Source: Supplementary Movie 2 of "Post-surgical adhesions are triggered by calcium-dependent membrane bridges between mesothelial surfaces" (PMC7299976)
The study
The authors coat microcarrier beads (Cytodex 3, called carriers) with the human mesothelial cell line Met-5A, stress the cells, usually by 15 min of drying in a flow hood, and use the beads as an in vitro model of how organ surfaces begin to adhere after surgery.

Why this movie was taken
It gives a closer live view of the interface between stressed mesothelial surfaces on carriers. It is 3D confocal reflectance imaging: grey level is reflected 552 nm laser light (collected at 547-555 nm), not a fluorescent marker, so bright spots are not a specific molecule. Single greyscale panel; two printed labels, upper left and lower right, mark carriers. Z-stacks (1 µm steps) were recorded every 5 min; the printed clock runs from 7:00:01 to 15:55:02, read as h:min:s, which fits 108 frames. What the clock's zero refers to is not stated. Scale bar 5 µm. No unstressed control is shown.

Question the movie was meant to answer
How do the shape and surface of stressed mesothelial cells on carriers behave over several hours, and how do they behave towards neighbouring cells?

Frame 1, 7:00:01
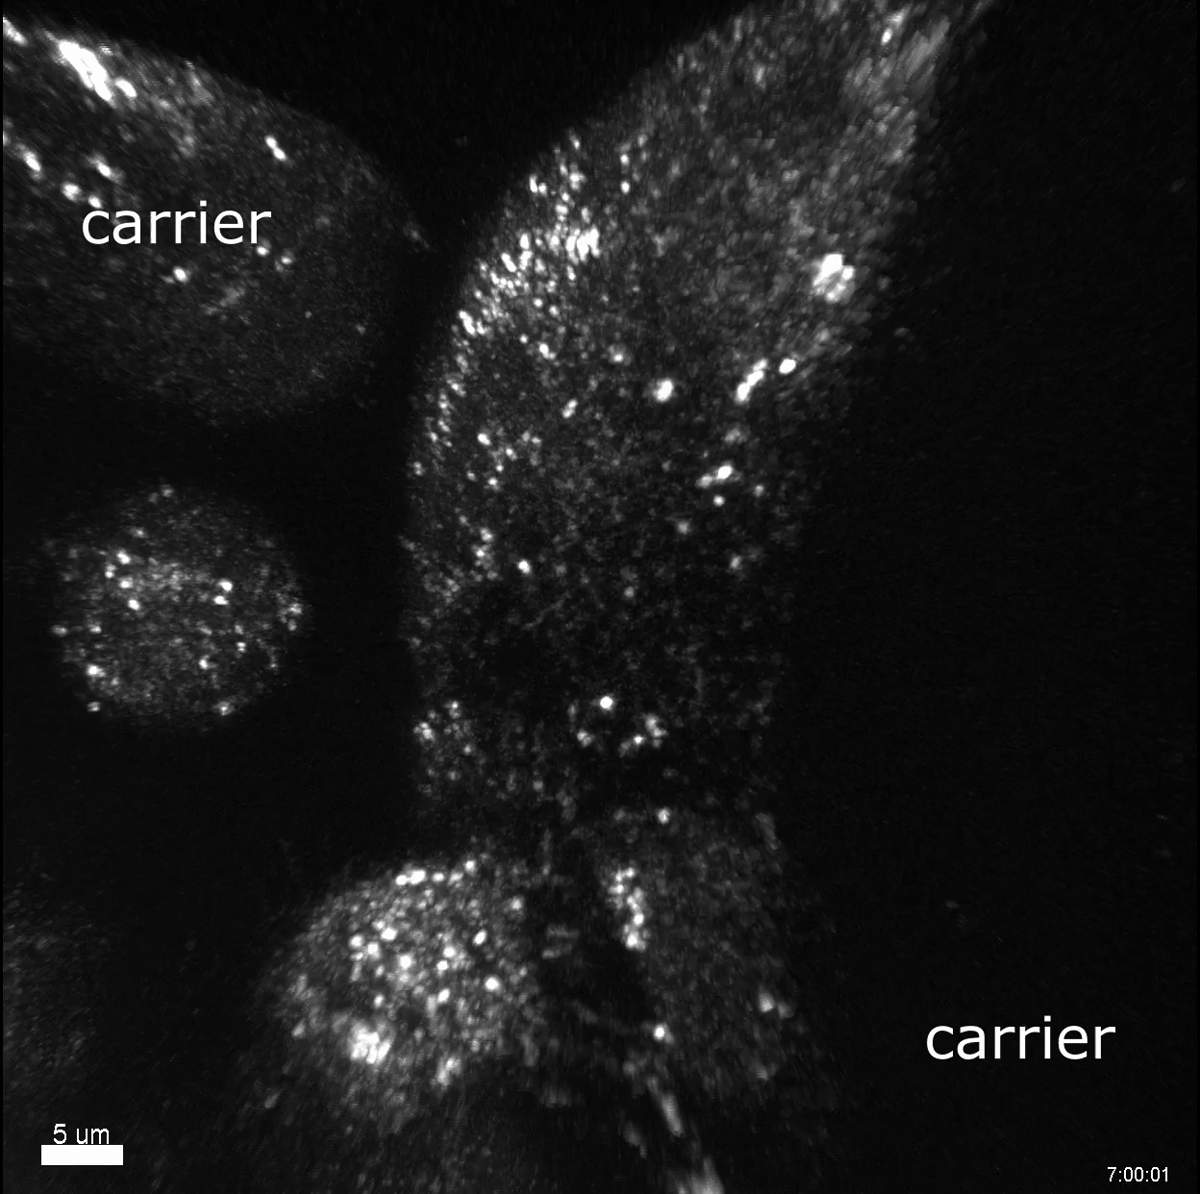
Mesothelial cells normally form a thin, flat sheet over the abdominal organs, with a microvillus- and glycocalyx-bearing surface that lets neighbouring organs slide without sticking. Here Met-5A cells on beads stand in for two such organ surfaces, and the experiment asks whether stressed cells change their surface and reach across to the opposing ones, a possible first step of an adhesion. The beads are probably dark because their hydrated gel reflects little light, whereas the cells scatter from membranes and dense granules, probably vesicles or other organelles; the bright grains cannot be assigned to a molecule.

At this point the cells bulge from their carriers rather than lying flat. One large elongated cell, or several whose borders are unresolved, domes up beside the lower right carrier, with two rounded bodies packed at its base. A separate rounded body, about 15 µm across, appears detached in this view, though it may be anchored at another depth. The large dome's outline is fairly smooth, and a dark gap of a few micrometres at its narrowest still separates it from the cell surface on the upper left carrier. No long protrusion bridges that gap, although reflectance could miss very thin ones. Without an unstressed control, the rounding cannot yet be attributed to drying.

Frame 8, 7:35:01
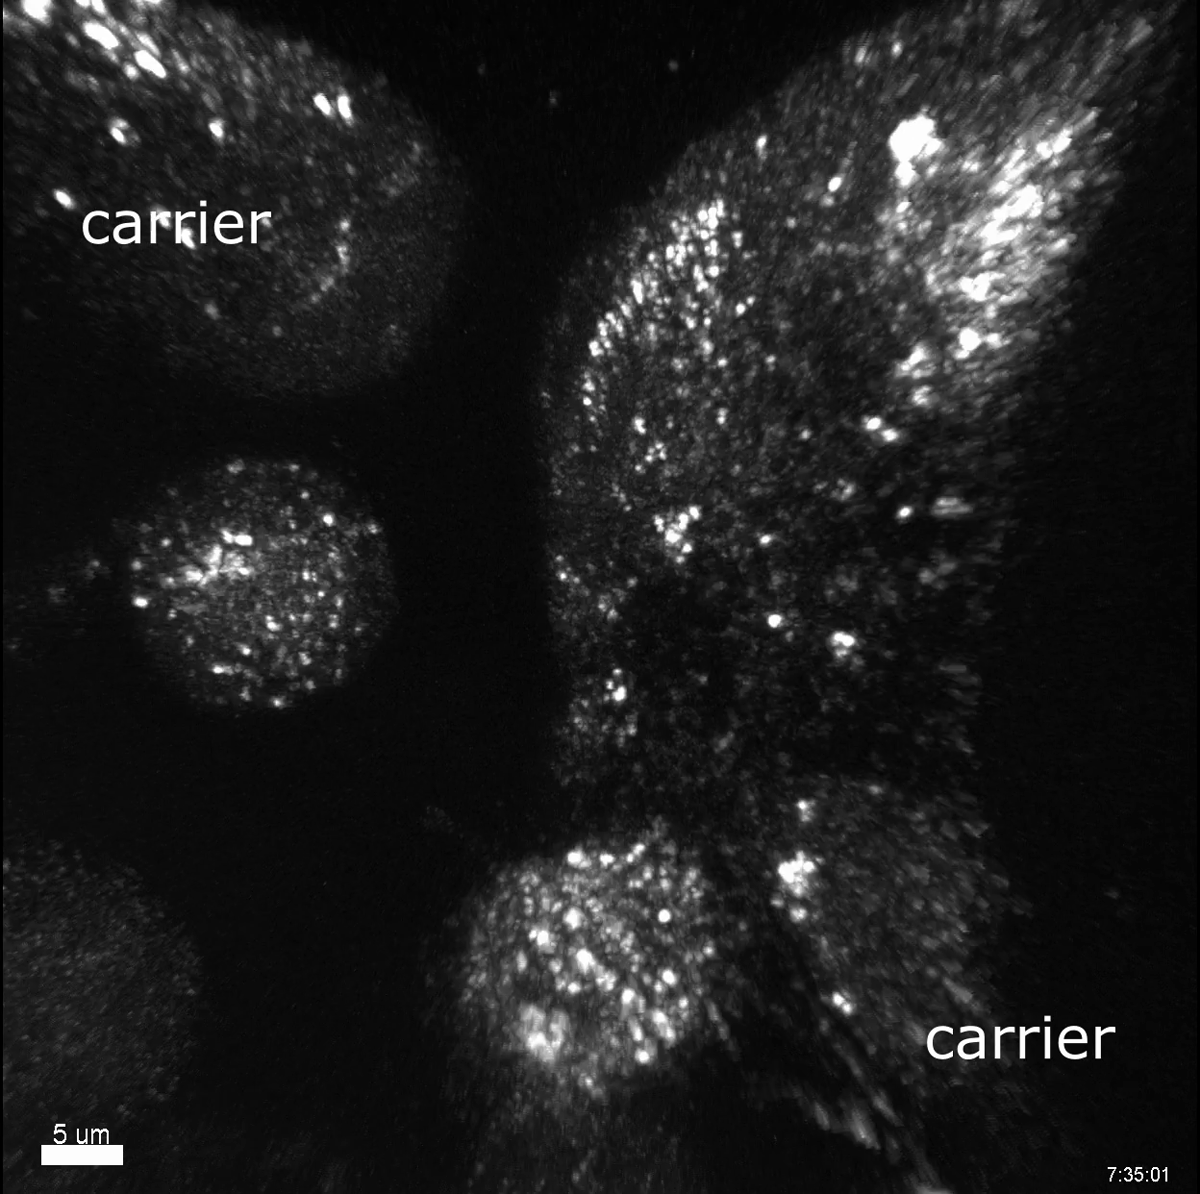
The two mesothelial surfaces have moved apart rather than joined. The dark gap at its narrowest has widened from a few micrometres to about 6 µm, and the detached rounded cell also lies farther from the dome. The dome and its basal cells have shifted together by roughly 8 to 11 µm, mostly after 7:10, while the upper left carrier's cell and the rounded cell moved about half as far. Because the cells kept much of their shape, the loose beads probably drifted or rolled; this need not be crawling or retraction. The movement shows that nothing holds these surfaces firmly together yet. A short nub on the upper left cell, facing the dome, is no longer distinct, and it never spanned the gap.

Inside the dome, granules keep rearranging. Its carrier-side flank brightened briefly at 7:05, faded, then grew bright and coarse from 7:25. Organelles may be gathering there, but tilting of the cell could also raise reflectance. The cells remain rounded, with no sign of respreading.

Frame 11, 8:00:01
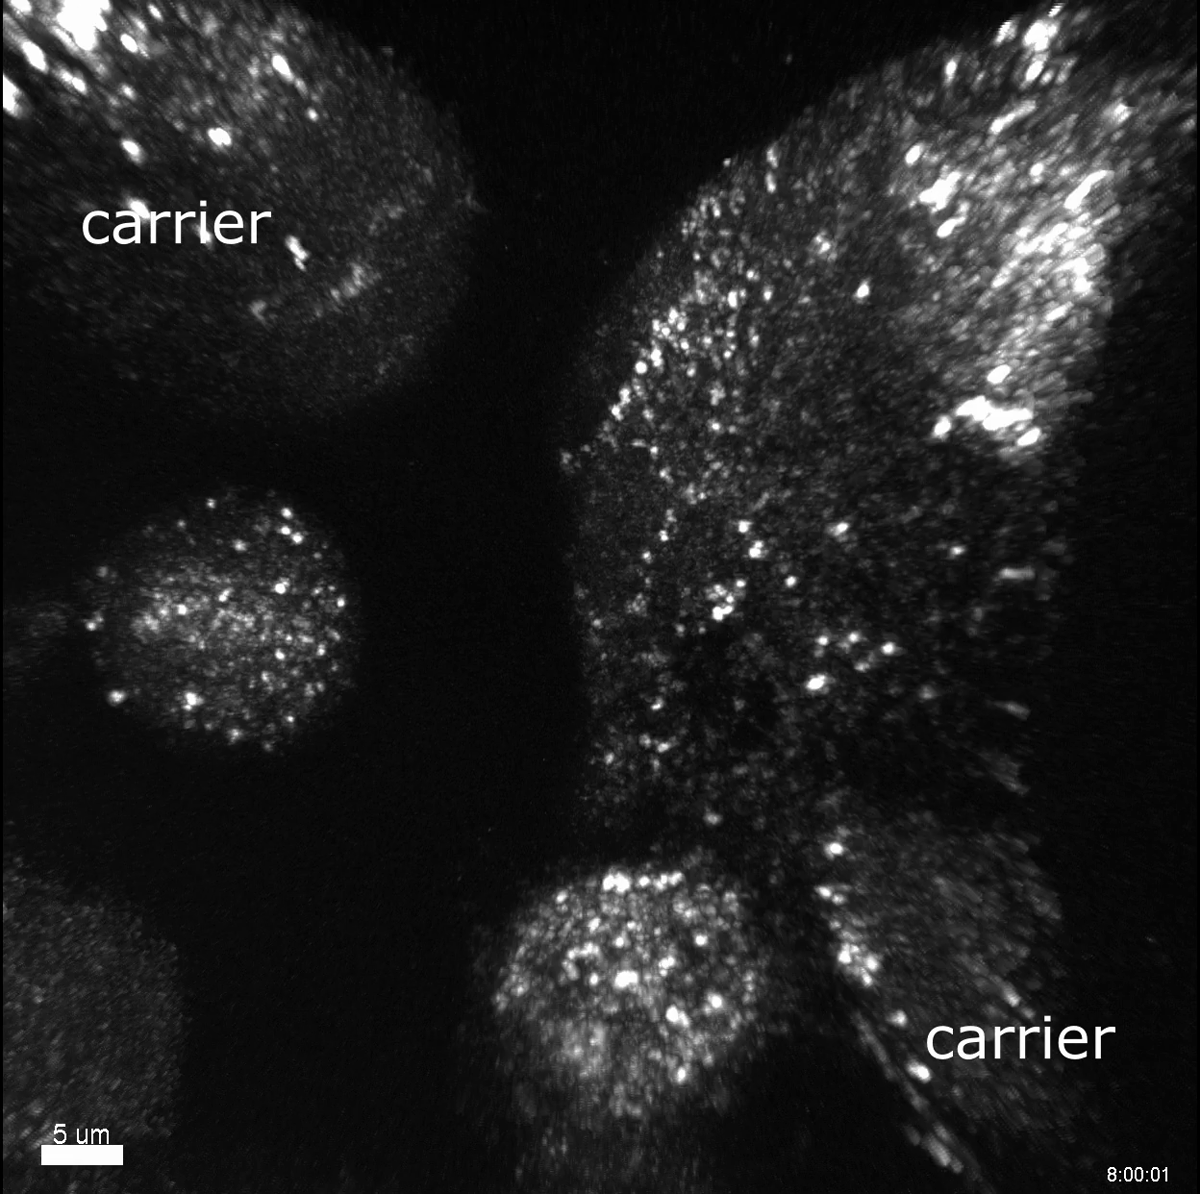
The stressed mesothelial cells still have not joined across the gap, which widens further, from about 6.5 to 8 µm at its narrowest. By 7:45 the round basal cell has shifted about 3 µm and the dome's granules 1-2 µm. After that the dome, its basal cell, the upper left cell and the detached rounded cell all drift the same way along the gap by about 1-2 µm, as loose beads would when they roll or settle. The rounded cell also slips about 1 µm away from the dome, so the gap between them reaches about 13 µm; neither pair behaves as if firmly held. The 8:00 view also stands in for 7:50, so the timing is coarse. A faint granular patch on the rounded cell's far side moved with it, perhaps an out-of-focus attachment.

Tiny points, about 1 µm or less, mark the facing rims of the dome and upper left cell. They could be early protrusions or edge granules; neither spans the gap.

The dome's carrier-side flank has stayed bright, while its clusters rearrange between stacks. Granules near the gap-facing rim now look sparser. Both fit continuing organelle movement, though tilting could contribute. The cells remain rounded, without clear respreading.

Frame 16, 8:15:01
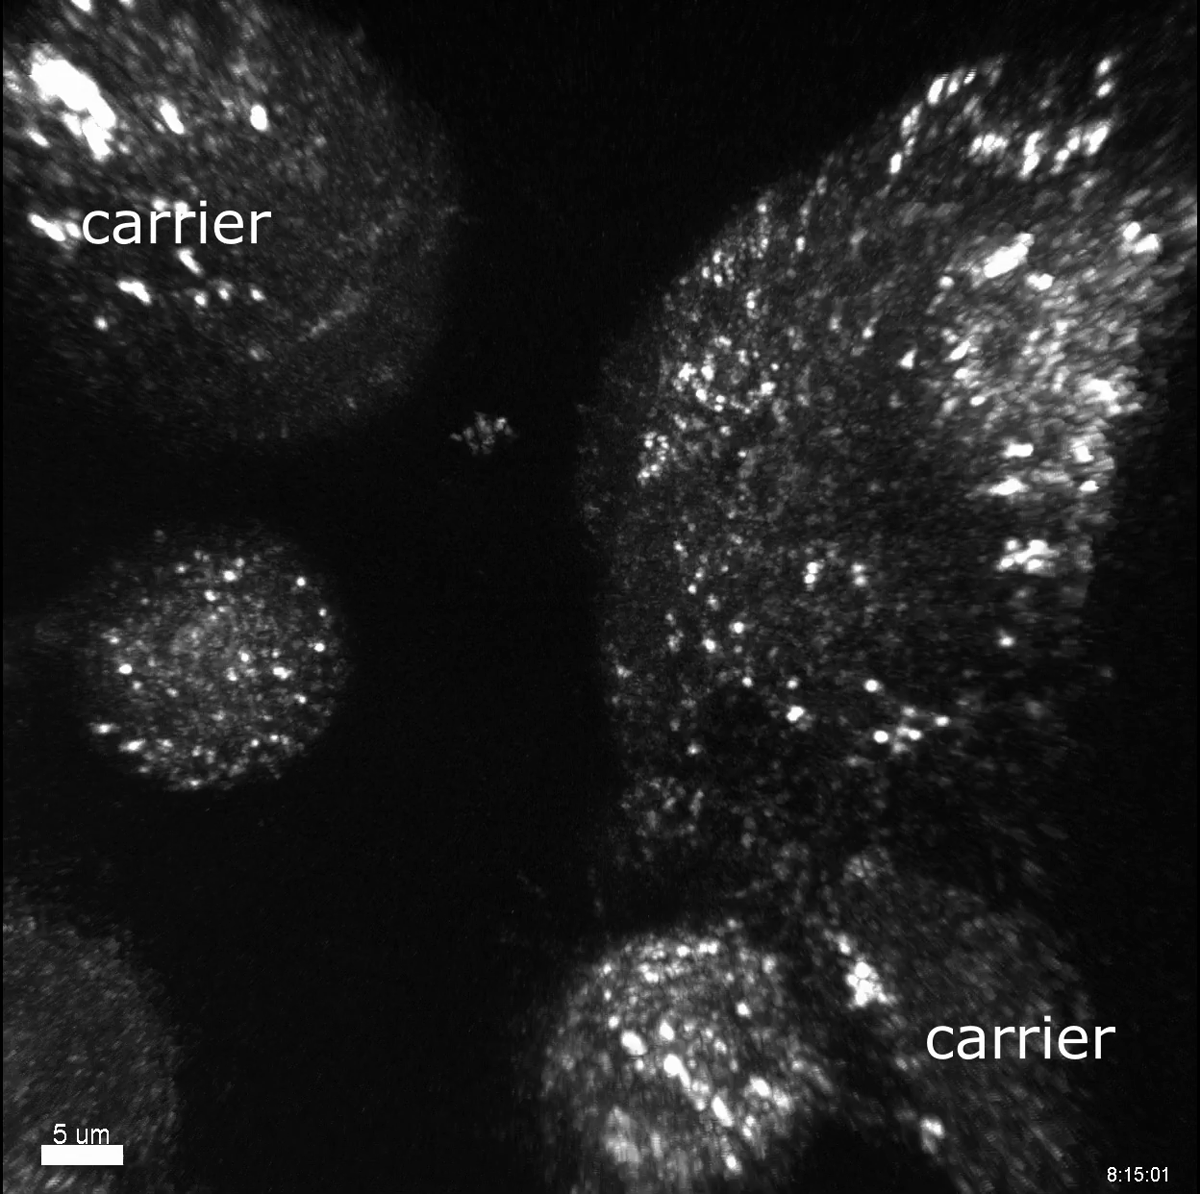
Granular material has entered the gap between the two mesothelial surfaces, but nothing visible joins them, and the gap reopens from about 7 to 10 µm at its narrowest by 8:15. A faint speck lay just off the upper left cell's rim at 8:05, an irregular granular cluster several micrometres long lay along the dome's rim at 8:10, and a compact one about 3-4 µm wide sits between the cells at 8:15. If the last two are the same object, it moved about 6-7 µm in five minutes, which suits a loose membrane fragment, perhaps shed by a stressed cell. A protrusion tip joined to a cell at another depth remains possible.

A very faint, straight streak also slants across part of the gap at 8:10 and 8:15, a few micrometres long. It could be a fine cell process or a loose fibre, and it is too dim to follow to either surface.

The dome and its basal cell moved together by several micrometres, fastest at the end, again suggesting that their bead is rolling. On the upper left cell, bright granules moved inward while the rim barely shifted, consistent with rotation or organelle transport. The distinct point on the dome's rim did not persist, and the cells remain rounded, without respreading.

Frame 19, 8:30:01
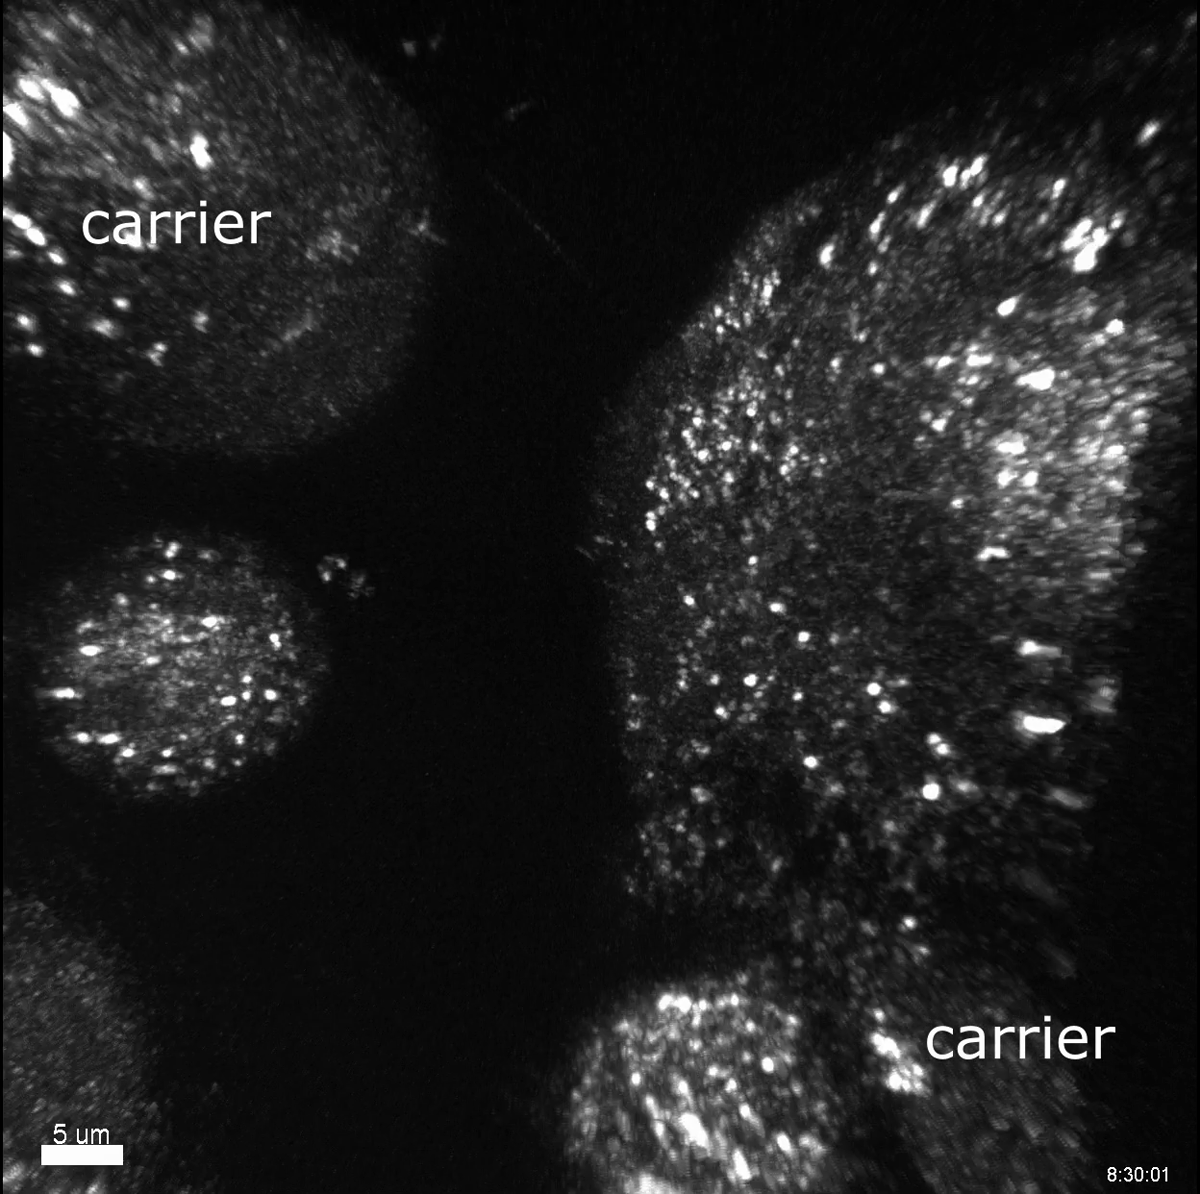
A very fine process or fibre now lies plainly in the gap between the stressed mesothelial cells. The streak that was barely visible at 8:10-8:15 is clear from 8:20, and by 8:30 it is a straight thread about 9-10 µm long, slanting from near the upper left cell toward the dome's flank. Its length and thinness suit a filopodium or membrane tether, but neither end visibly joins a cell, so a loose fibre or a process attached at another depth remains possible. Meanwhile the gap widens from about 10 to 13 µm, so the thread does not hold the two surfaces together. A short spike persists on the upper left cell's rim, and a tiny tuft appears on the dome's facing rim; both could be edge protrusions.

The granular cluster is probably a loose fragment rather than a protrusion tip. It passes beside the dome, doubles back, then lies next to the detached rounded cell, covering roughly 6-13 µm between stacks if it is one object.

The dome and basal cell shift together by about 3-4 µm while the rounded cell moves about 2 µm away, so no firm linkage is apparent. Dome granules keep rearranging.

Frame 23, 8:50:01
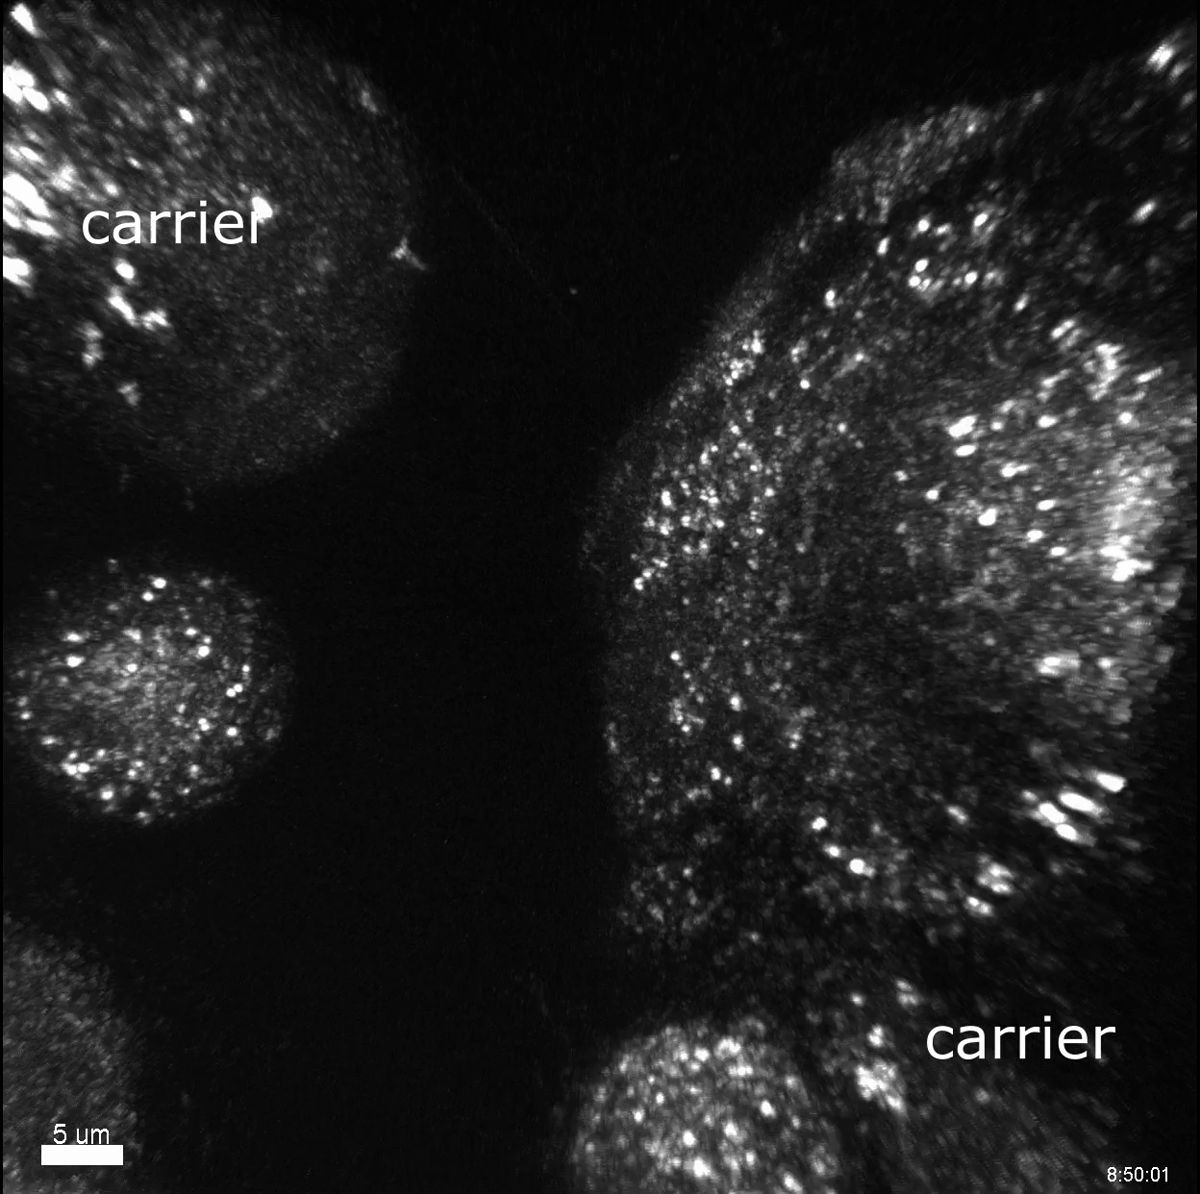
The fine thread is probably tethered to a cell: it persists while the granular fragment wanders freely past it. Over 20 minutes the thread keeps its straight slant and shifts only a few micrometres, roughly with the cells. It can now be traced for about 12 µm, and its near end lies about 2 µm from the upper left cell's rim. That fits a filopodium or membrane tether from that cell, or from another cell at a different depth, but the far end still stops short of the dome. Its apparent lengthening could be growth or better alignment with the imaged depth.

The short spike on the upper left cell also persists and now looks forked, as an actin-supported protrusion might. The dome's facing rim is finely fringed too, with hairs up to about 1 µm at 8:40, probably microvilli or short filopodia. The fragment, if one object, jumps nearly 30 µm between 8:40 and 8:45, then disappears from view, favouring loose debris.

The dome develops a finely granular shoulder on its upper flank by 8:50, either a bulging lobe or another cell rotating into view. The detached rounded cell drifts another 2 µm or so away, so no firm bridge is evident.

